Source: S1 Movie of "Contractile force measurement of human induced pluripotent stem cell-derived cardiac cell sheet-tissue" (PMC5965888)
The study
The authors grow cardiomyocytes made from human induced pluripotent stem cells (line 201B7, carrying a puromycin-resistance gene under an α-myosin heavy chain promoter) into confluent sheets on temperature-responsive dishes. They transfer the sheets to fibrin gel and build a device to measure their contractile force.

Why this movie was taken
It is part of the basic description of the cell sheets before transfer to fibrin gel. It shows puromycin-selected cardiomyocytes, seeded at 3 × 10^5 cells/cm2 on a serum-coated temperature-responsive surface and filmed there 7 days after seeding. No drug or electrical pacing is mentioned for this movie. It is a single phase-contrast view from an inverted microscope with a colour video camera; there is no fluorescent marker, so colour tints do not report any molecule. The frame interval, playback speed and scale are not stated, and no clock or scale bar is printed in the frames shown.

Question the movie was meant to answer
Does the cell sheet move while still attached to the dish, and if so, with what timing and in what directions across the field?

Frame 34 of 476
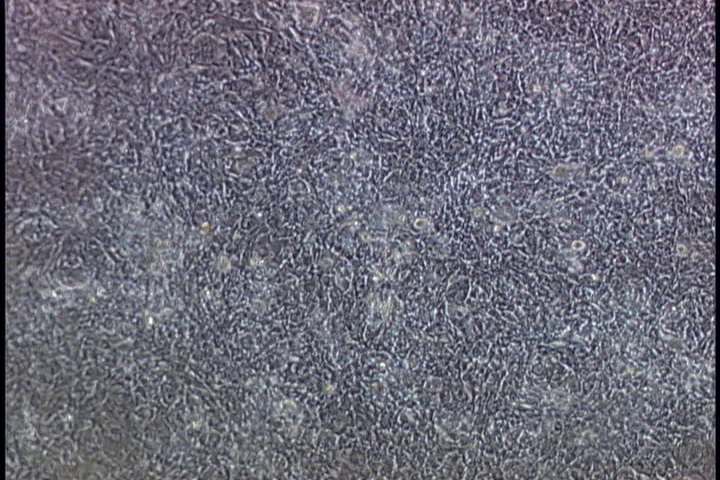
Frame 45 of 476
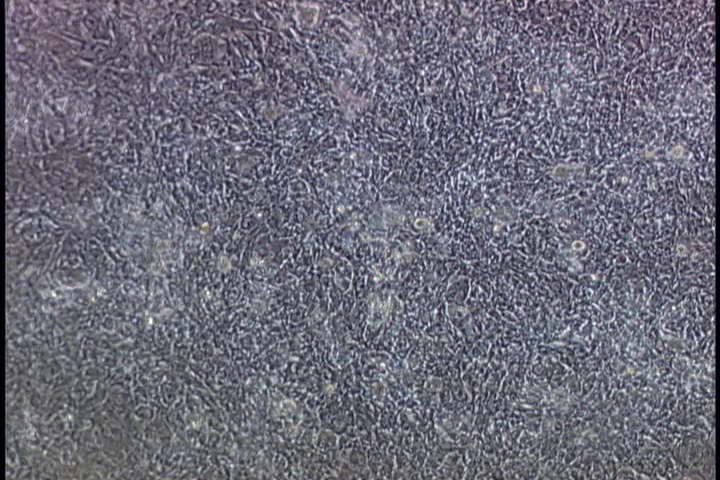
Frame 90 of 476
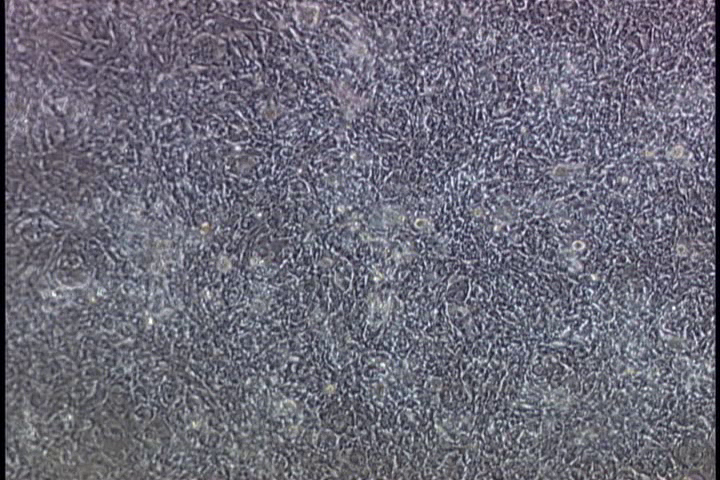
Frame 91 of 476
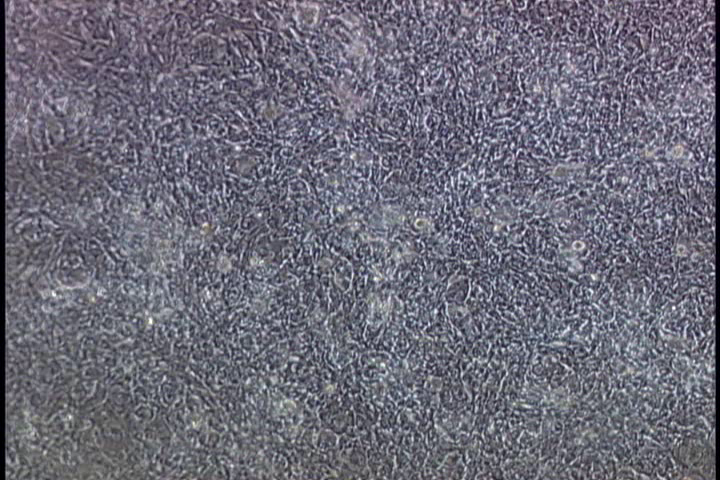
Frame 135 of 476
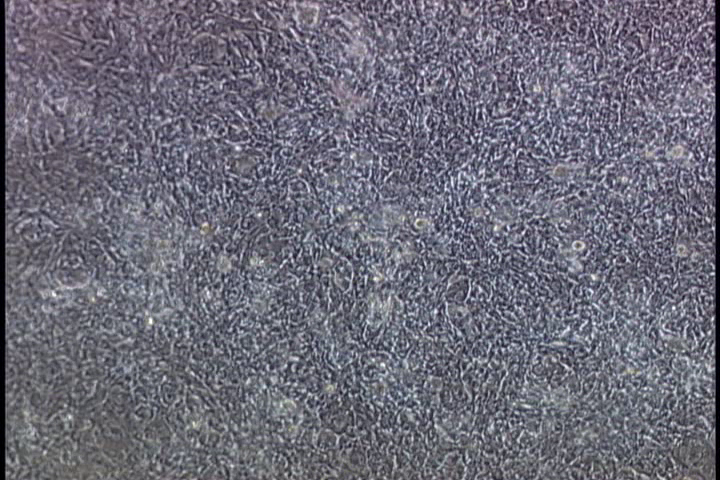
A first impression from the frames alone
Patches start contracting together but let go at different times. The notes' displacement record puts the start of contraction within about one frame across the view, while relaxation is spread over nearly three frames and the mid-recovery pattern differs from the peak pattern. In cardiac muscle generally, relaxation depends on calcium removal, cross-bridge detachment and load. Inference: either patches remove calcium at different speeds, or weaker patches are held stretched until stronger neighbours release. The second option would be a mechanical interaction that sharing an action potential does not abolish. If the order of release is the same every beat, it is a property of the tissue and could serve as a sensitive readout of diastolic function while the sheet is still on the dish.

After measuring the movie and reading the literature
Heart-cell patches share a start, then diverge
In one sheet of lab-grown human heart cells stuck to a dish, neighbouring patches start each beat almost together but then follow different time courses, including when they begin to let go; video compression hides how large the release difference is, and a 2021 study of similar sheets already described and modelled the effect.

What counts against the finding comes first. The reader proposed that a repeating release order would show a tissue property. I made a synthetic movie in which every patch shared one time course and compressed it. The tracker then reported a false release order that also repeated from beat to beat. Against that control, only 20 of 295 patches stand out at half release, scarcely above the 15 expected. The size of the half-release stagger cannot be trusted in this file.

A narrower claim survives. At early release, when motion has fallen to 75% of peak, 65 of 295 patches fall outside the control, and 64 of these lie on the same side of the median in all ten beats. Late in the rise, 96 of 295 stand out (86 in every beat). Onset is nearly common: SD 0.64 frame at 15% of peak, though not identical. So patches diverge throughout the twitch, and the effect is not specific to release. Independent measures agree: a second time course carries 4.95% of the motion against at most 0.76% in the controls, and motion direction turns by 14 degrees during release against 2.

The cause is untested. No calcium, voltage or force was recorded with this movie. There is no travelling wave across the field. I favour synchronously excited cells of unequal strength or speed pulling on one another on a rigid dish. The direct sign, a shortening patch that shortens further while the field releases, appears in 12 of 167 patches and in 0 of 181 in the control: real, but rare. Other signs fail: late displacement growth is no more frequent than in the control (27 versus 42 of 295), and a rise-release correlation I had used is stronger in the control, so I withdraw it. Calcium removal differing between patches remains possible.

On fibrin gel (S2) release looks uniform, SD 0.11 frame in 58 patches, but bulk motion and lower magnification prevent a clean comparison.

The source paper calls this movie synchronous with random beating directions and does not address local release. PMC9299844 already reports synchronous onset, locally different and beat-constant contraction shapes on rigid dishes, including temperature-responsive ones, their loss on detachment, and a model. PMC7511828 reports ordered relaxation. What remains new is minor: control-corrected counts and the turning of motion during release, in one sheet.

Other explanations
1) Differences in calcium removal alone, about 15%: not excluded, no calcium in S1 and S4 too coarse. Differences during the rise argue against it as the only cause. The rise-release correlation cannot be used: real rho 0.43 (75% rise versus half fall), but the control gives 0.80. 2) Compression explains the whole pattern, about 10%: it can explain most half-release spread (20 of 295 outside) and its repeatability, but not the second mode, the direction change, the map, or 65 of 295 at early release. 3) Local passive or viscous lag, about 8%: fits worse (2.4% unexplained) than shift (1.6%) or duration (1.4%). 4) Conduction delay, about 2%: no gradient. The specific version 'weak patches stay stretched until strong ones release' has limited support: 12 of 167 patches versus 0 of 181, and no test of strength or load was possible.

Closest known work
PMC9299844 (opened by passages; J Physiol 2021) is nearest: hiPSC-cardiomyocyte monolayers on rigid plastic, including PIPAAm UpCell dishes. In 100-um squares it reports synchronous starts followed by differently shaped profiles, constant beat to beat, with similar voltage traces; complexity nearly vanishes on detachment or hydrogel; a model with heterogeneous calcium on a stiff substrate gives shortening, elongation and delayed transients. Same: cells, surface type, onset/late-divergence pattern, repeatability. Differs: multi-peaked traces and duration (CD50) rather than release order; motion magnitude rather than direction. It also reports no significant difference in CD50 or start-time variability between glass and hydrogel, which argues against reading S2 simply as a stiffness effect. Left as new: only the direction change in release and the control-corrected counts. PMC7511828 (opened by passages; 2020): contraction from multiple sites, relaxation wave from the sheet centre, attributed to calcium uptake and possible passive stretch; that whole-sheet wave is not seen in this field. PMC13574337 (abstract opening only): sarcomere heterogeneity within cells.

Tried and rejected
Repeatability as proof: the compression artefact repeats as well. Half-release order patch by patch: 20 of 295 outside control band. Rise-release correlation: stronger in the control (0.80 and 0.83) than in the movie (0.43 and 0.33), so withdrawn. Conduction-wave plane fit: R2 0.002. Late displacement growth: 27 real versus 42 control patches of 295; above 10% of peak 9 versus 2. Double peaks: 0 of 295 reproducible. Passive lag: poorer fit. Pooling patches did not shrink the S1 spread (half-fall SD 1.4-1.9 frames). First S2 tracking had wrongly phased beats; replaced by a check.

